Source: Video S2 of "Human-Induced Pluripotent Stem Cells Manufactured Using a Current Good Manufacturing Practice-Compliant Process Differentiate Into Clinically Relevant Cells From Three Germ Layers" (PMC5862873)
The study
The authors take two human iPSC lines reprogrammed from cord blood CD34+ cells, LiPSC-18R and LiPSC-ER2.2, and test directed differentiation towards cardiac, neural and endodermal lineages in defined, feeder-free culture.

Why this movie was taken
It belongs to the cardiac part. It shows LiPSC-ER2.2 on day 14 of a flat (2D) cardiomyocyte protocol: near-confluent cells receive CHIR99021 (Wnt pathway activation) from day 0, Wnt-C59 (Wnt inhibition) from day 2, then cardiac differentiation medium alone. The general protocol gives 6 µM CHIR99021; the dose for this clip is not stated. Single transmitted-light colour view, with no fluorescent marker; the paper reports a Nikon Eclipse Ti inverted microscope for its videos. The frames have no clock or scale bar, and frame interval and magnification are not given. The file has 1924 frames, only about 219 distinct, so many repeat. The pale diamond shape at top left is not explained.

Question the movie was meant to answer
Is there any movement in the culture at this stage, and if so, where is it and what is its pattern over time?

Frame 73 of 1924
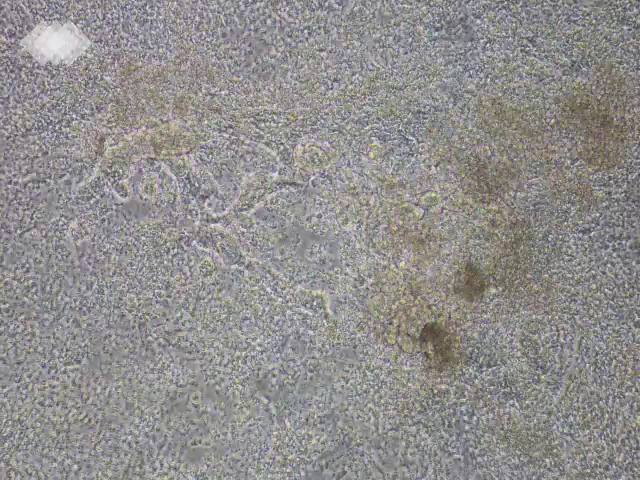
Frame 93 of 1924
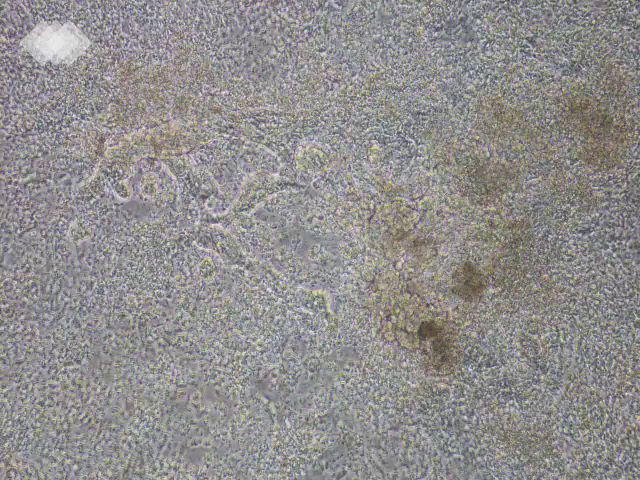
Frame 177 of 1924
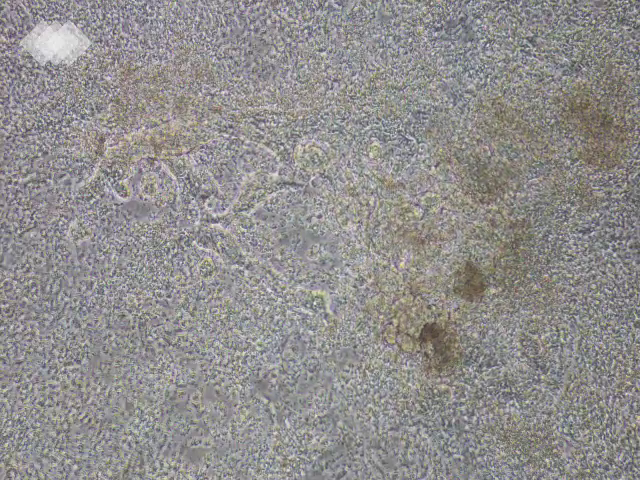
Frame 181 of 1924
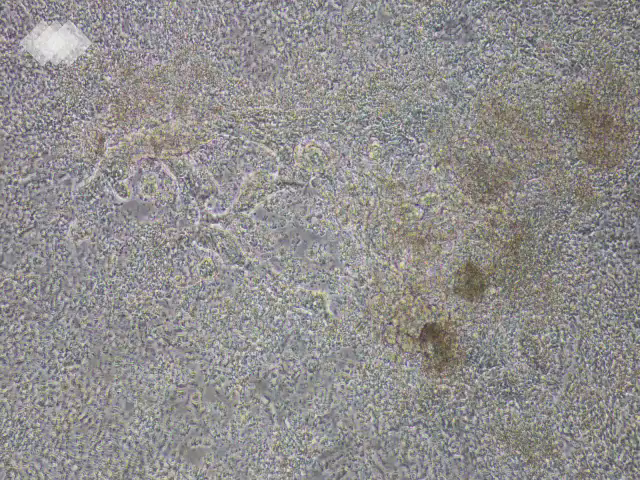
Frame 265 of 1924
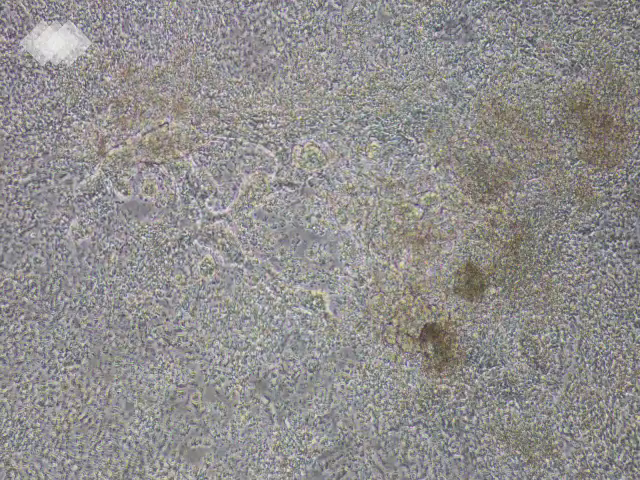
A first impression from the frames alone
Two neighbouring patches of one almost continuous layer beat at separate, slipping rhythms. Seen: the mound reaches half-shortening near frames 85, 429, 757, 1097, 1430 and 1769, and the fold near 225, 661, 1073 and 1485. The fold follows the preceding mound onset by about 140, 230, 315 and then 55 frames. It therefore falls in the mound's rest, just before its onset, or as it is about to release. A single pacemaker with a fixed conduction delay would keep this delay constant. Established: well-coupled cardiomyocyte sheets usually entrain to the fastest pacemaker. Inference: each patch has its own pacemaker cells, and current does not pass effectively between them although force does.

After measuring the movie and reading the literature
Neighbouring heart-cell patches keep different beating rhythms
In one filmed field of human stem-cell-derived heart cells, two neighbouring patches that tug on shared tissue beat about 25% apart in rate (six beats against four), although the paper circles what appears to be this field as one large beating area and calls such areas synchronized.

Electrical coupling was not tested here: there is no voltage, calcium, pacing or connexin record, and the film is short. What can be seen is motion, in one field.

Two parts of this culture beat, and they do not beat together. The mound by the dark clumps contracts six times, every 336 frames on average. The folded strand contracts four times, every 419 frames. The fold follows the preceding mound beat by 142, 238, 316 and then 58 frames, while single onsets are good to about 8 frames. Both patches share every frame, so repeated frames cannot produce this.

Each beat has its own territory. The two shortening zones share no blocks, and each shows no average shortening during the other's beat. Maps repeat in five of six mound beats and in the two fold beats not overlapped by mound motion. Between them lies a strip pulled toward the mound in one beat and toward the fold in the other: 16 of 57 shared blocks are strongly opposed, while 13 are not opposed. So force reaches across the gap.

The best explanation, at about 70%, is two cardiomyocyte islands paced from within, linked by tissue that carries pull but not reliably excitation. A single pacemaker with fixed delay is ruled out. Intermittent 5:4 conduction is not. The ratio fits (1.246, range 1.22-1.27), and fold beats tend to appear first on the mound-facing side, by 0-11 frames. It would, however, need delays longer than a whole mound period. Whether the fold shifts the mound's timing cannot be judged: intervals with a fold beat are 345, 328, 341 and 340; the only one without is 328.

In Video S1, the same line at day 8, two adjoining territories also differ, at about 120 and 246 frames, with lags of 18-48 frames. This repeats the mismatch, not the slip, in one of five other movies. S4, S5 and S6, from the other line, show one dominant period; a few weak edge blocks deviate and were not pursued. S3 is too sparse.

The paper cites Videos S1-S4 for 'synchronized beating areas'. Its Figure 2A panel appears to show this field with one ellipse around both patches. I found no asynchrony in passages searched.

The phenomenon is ordinary in kind: locally synchronized subgroups are already reported by label-free video (PMC13405318), and joined hES clusters did synchronize elsewhere (PMC8178324). What remains is one more case, and a correction: this field holds two beating rhythms, not one.

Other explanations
(a) One pacemaker with a fixed conduction delay: excluded by 4 of 4 lags (142, 238, 316, 58), <2%.
(b) Intermittent conduction from the faster mound, e.g. 5:4 Wenckebach with lengthening delay and a dropped beat. For: ratio 1.246 includes 5:4; lags lengthen by 96, 78 and ~79 frames if the fourth is read as ~395; fold beats appear first on the mound-facing side. Against: delays would exceed the contraction (half-width ~57 frames) and reach more than one mound period. About 15%; a single 5:4 cycle cannot reject it.
(c) Two pacemakers with weak mutual phase pull: fold intervals scatter more (441, 406, 411) than mound ones. About 12%, n=3. S1's near-2:1 timing fits 2:1 conduction, locking or coincidence.
(d) Fold passively dragged by the mound: excluded for the two clean fold beats (225, 666), which shorten locally with the mound at rest, <1%.
(e) Frame repetition, splicing or focus: cannot shift one patch against the other within the same frames, <1%.

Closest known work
Nearest: PMC13405318 (opened by keyword): label-free video of cardiomyocyte clusters; not globally synchronized but in local subgroups. Same: asynchronous neighbours in one field. Left as new: one field where an unpatterned hiPSC layer shows the rate mismatch together with opposite pulling of shared tissue, and the mismatch with this paper's wording.
PMC8178324 (opened by keyword): two hES-cardiomyocyte clusters in contact synchronize to a longer interval and separate when cut; notes fibroblasts suppress synchronization. Same: islands with own intervals. Differs: contact gave synchrony; here neighbours stay apart.
PMC13271624 (opened by keyword): hiPSC cardiomyocytes often couple poorly; Cx43 vesicles improve synchrony. An intervention.
PMC10891142 (opened by keyword): simulation of fibroblast-linked myocytes with delays and block; relevant to rival (b) and S1.
PMC5339708 (opened by keyword): MEA study excluding unsynchronized electrodes.
PMC12900431 (abstract opening only): phase resetting in hiPSC-CM spheroids.

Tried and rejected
Fixed-delay single pacemaker, passive dragging of the fold, frame-repeat artefact: rejected. 5:4 conduction: not excluded, raised to ~15% because fold beats tend to appear first on the mound-facing side. Phase resetting of the mound: inconclusive; only one fold-free interval. NMF on S1, S3, S4 was confused by drift and propagation; replaced by per-block period maps for S1 and S4, and used for S5, S6. First null was trivially zero from frozen frames; redone in a check. My earlier wording that shared tissue as a whole moves in opposite directions was too broad: 16 of 57 blocks strongly, 13 not at all. No conversion to seconds (no clock) or micrometres (Fig 2A scale label unreadable).

